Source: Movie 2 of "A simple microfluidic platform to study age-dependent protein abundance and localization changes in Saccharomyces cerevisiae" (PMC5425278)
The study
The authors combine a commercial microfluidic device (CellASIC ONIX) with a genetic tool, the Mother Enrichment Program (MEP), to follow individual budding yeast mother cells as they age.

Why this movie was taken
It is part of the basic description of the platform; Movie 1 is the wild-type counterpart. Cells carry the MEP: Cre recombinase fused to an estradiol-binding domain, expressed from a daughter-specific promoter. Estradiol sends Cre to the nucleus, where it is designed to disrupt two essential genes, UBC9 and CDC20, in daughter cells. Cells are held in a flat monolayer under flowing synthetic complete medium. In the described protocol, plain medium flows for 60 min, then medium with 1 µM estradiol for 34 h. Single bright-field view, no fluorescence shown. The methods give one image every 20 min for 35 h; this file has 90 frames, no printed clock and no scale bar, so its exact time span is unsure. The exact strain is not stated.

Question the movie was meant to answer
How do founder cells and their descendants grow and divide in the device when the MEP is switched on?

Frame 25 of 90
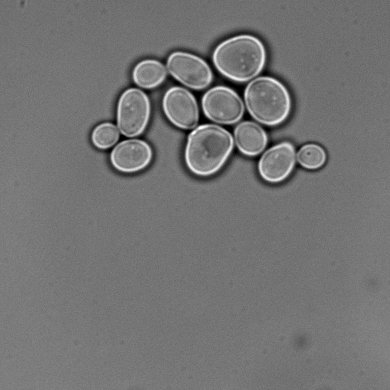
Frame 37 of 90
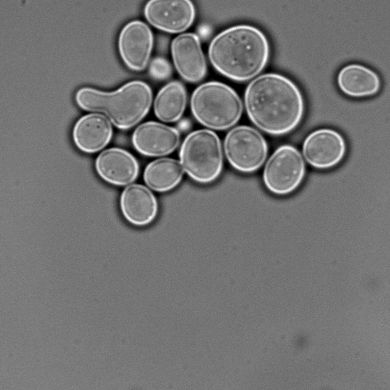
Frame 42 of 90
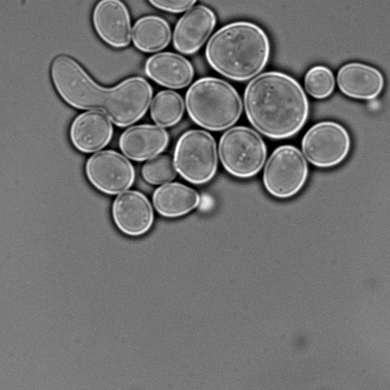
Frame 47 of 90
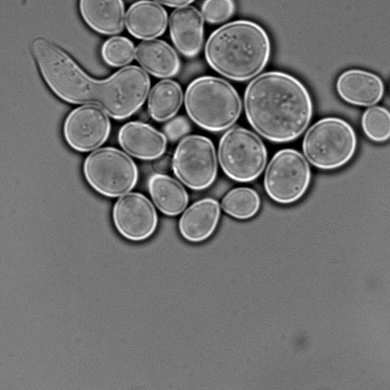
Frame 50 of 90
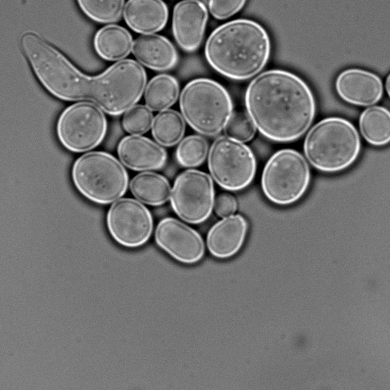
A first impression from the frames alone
In stalled pairs the bud overtakes its presumed mother in size. Seen: at about frame 25 the oval founder is larger than its partner. They are about equal by frames 41-42. By frame 90 the partner is clearly larger (very roughly 80 versus 62 sheet pixels across), while the oval founder has almost plateaued. The same reversal occurs in a second pair, where the tiny bud of frame 23 becomes the giant cell at the field edge and its parent stays modest. It occurs again in a third, where the bud of frame 28 ends larger than the cell it grew on. Known: polarised secretion sends most growth into the bud, and bud growth continues in mitosis. Inference: the pairs may still be joined, or locked in a bud-growth programme after anaphase failed, so the bud loses its normal size limit. This would be stronger evidence for budded arrest than enlargement alone, because two separated G1 cells would not consistently give the younger one the larger size. The notes recorded enlargement but not this reversal.

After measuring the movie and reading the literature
Some buds of stalled yeast pairs outgrow mothers
In 3 of 8 measured mother-bud pairs in one movie of yeast with a genetic brake on daughter cells, the younger half caught up with the older half and grew to about 1.7 to 2 times its outline area; whether the two halves were still joined could not be tested.

Budding yeast normally split into a larger mother and a smaller daughter. Here daughters carry a genetic switch meant to remove Cdc20 and Ubc9 and stop them in mitosis. The first reader noticed that in stalled pairs the bud ends up larger than the cell it grew on.

First, what cannot be tested. No marker shows whether the partners are still joined or in mitosis. The substitute I tried, how constant the gap between partners stays, failed: unrelated touching cells are just as constant.

What is seen is solid but limited. In the three named pairs, the younger partner stays close to parity and overtakes at about frames 33, 42 and 56, ending at 1.71, 2.04 and 1.70 times the older partner's area. A second outlining rule gives 1.64-1.99. Two of the parentages are clear and the founder's is likely. The founder pair crosses earlier than the reader said, and the third pair first falls back to 0.80. Counting every pair I could measure, 3 of 8 reverse clearly. Two edge or upper pairs end near parity (b8/b9 1.05, c6/c5 0.97-1.12) and three end at 0.70-0.83. In wild-type Movie 1, three daughters reach 0.86-1.03 of their mothers and go no further. Equality is therefore ordinary; doubling is not.

The likeliest account, at about even odds, is a budded arrest with growth going mostly into the bud. Loss of Cdc20 is known to let the bud grow to its mother's size (PMC5365125), the bud dominates growth after it appears, and arrested cdc20 cells enlarge and plateau over 9 h. A longer arrest could carry the bud past parity.

Several measurements speak against a simple version. Partners first grow in parallel, and H outgrew K for about ten frames. The stalled pair B-G makes new buds beside its neck at frames 48-50, so a stall can end. Daughter L swells without a visible bud beside a parent that has already formed a new protrusion, so a large younger cell does not prove that the pair is joined. The reader's argument from separated cells is weakened accordingly, and 'anaphase failed' is untested.

The paper draws a giant 'daughter cell arrested in mitosis' from this colony but gives no sizes; Figure 3 adds nothing on this. What is left as new is an uneven overshoot beyond mother size in three pairs of one movie: real, but a modest extension of a known arrest.

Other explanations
1. Pairs have separated and the younger cell swells without budding, about 30%. For: L; B-G leaving its stall; no evidence of joining. Against: E and H budded within 11-13 frames of their own emergence, whereas D, F and K show no bud for over 60 frames.

2. Position, time of birth or crowding decides which cell grows, about 12% as sole cause and likely a modifier. For: the three reversing pairs are early and at the colony edge, and the c pairs and B-G are interior. Against: partners in contact, both with free edge, still diverge; but edge pair b9-b8 only reaches 1.05.

3. Flattening, focus or outline artefact, about 3%. Against: two outline rules agree, visible by eye, wild type stays near parity. Exact volume ratios remain unknown.

4. Wrong parentage, about 5% and for C-D only; E-F and H-K are clear.

5. Normal daughter maturation explains parity (Movie 1) but not 1.7-2.0.

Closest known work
Nearest: PMC5365125 (opened, passages): on Cdc20 loss 'the bud grows until it is essentially as large as the mother'. Same arrest and parity. Left as new: overshoot to 1.7-2.0 times in area, in 3 of 8 pairs, during a longer stall.

PMC10130656 (opened, passages): cdc20-1 cells enlarge and plateau over 9 h; whole-cell mean volume only.

PMC10371227 (opened, passages): the bud dominates growth in S/G2/M in cycling cells; it cites Leitao and Kellogg 2017, not opened.

PMC6303054 (opened, passages): daughters of giant cells 'are always born smaller than mother cells'; cells there are released, not arrested after budding.

PMC6386581 (opened, search words found no match): excessive cell growth.

PMC5425278: source paper, opened.

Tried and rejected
Gap constancy as evidence of joining: it first looked supportive, but rejected after more unrelated touching cells gave the same constancy. 'All stalled pairs reverse': rejected, 3 of 8. Parity as evidence of arrest: rejected, wild-type daughters reach it. 'A separated younger cell would not swell': weakened by L. Backward tracking of interior cells failed and was reseeded. The c6/c5 value 1.36 came from a failed c5 outline and is replaced by 0.95-1.12. b2 and some late G outlines failed and are not used. An open neck could not be seen.

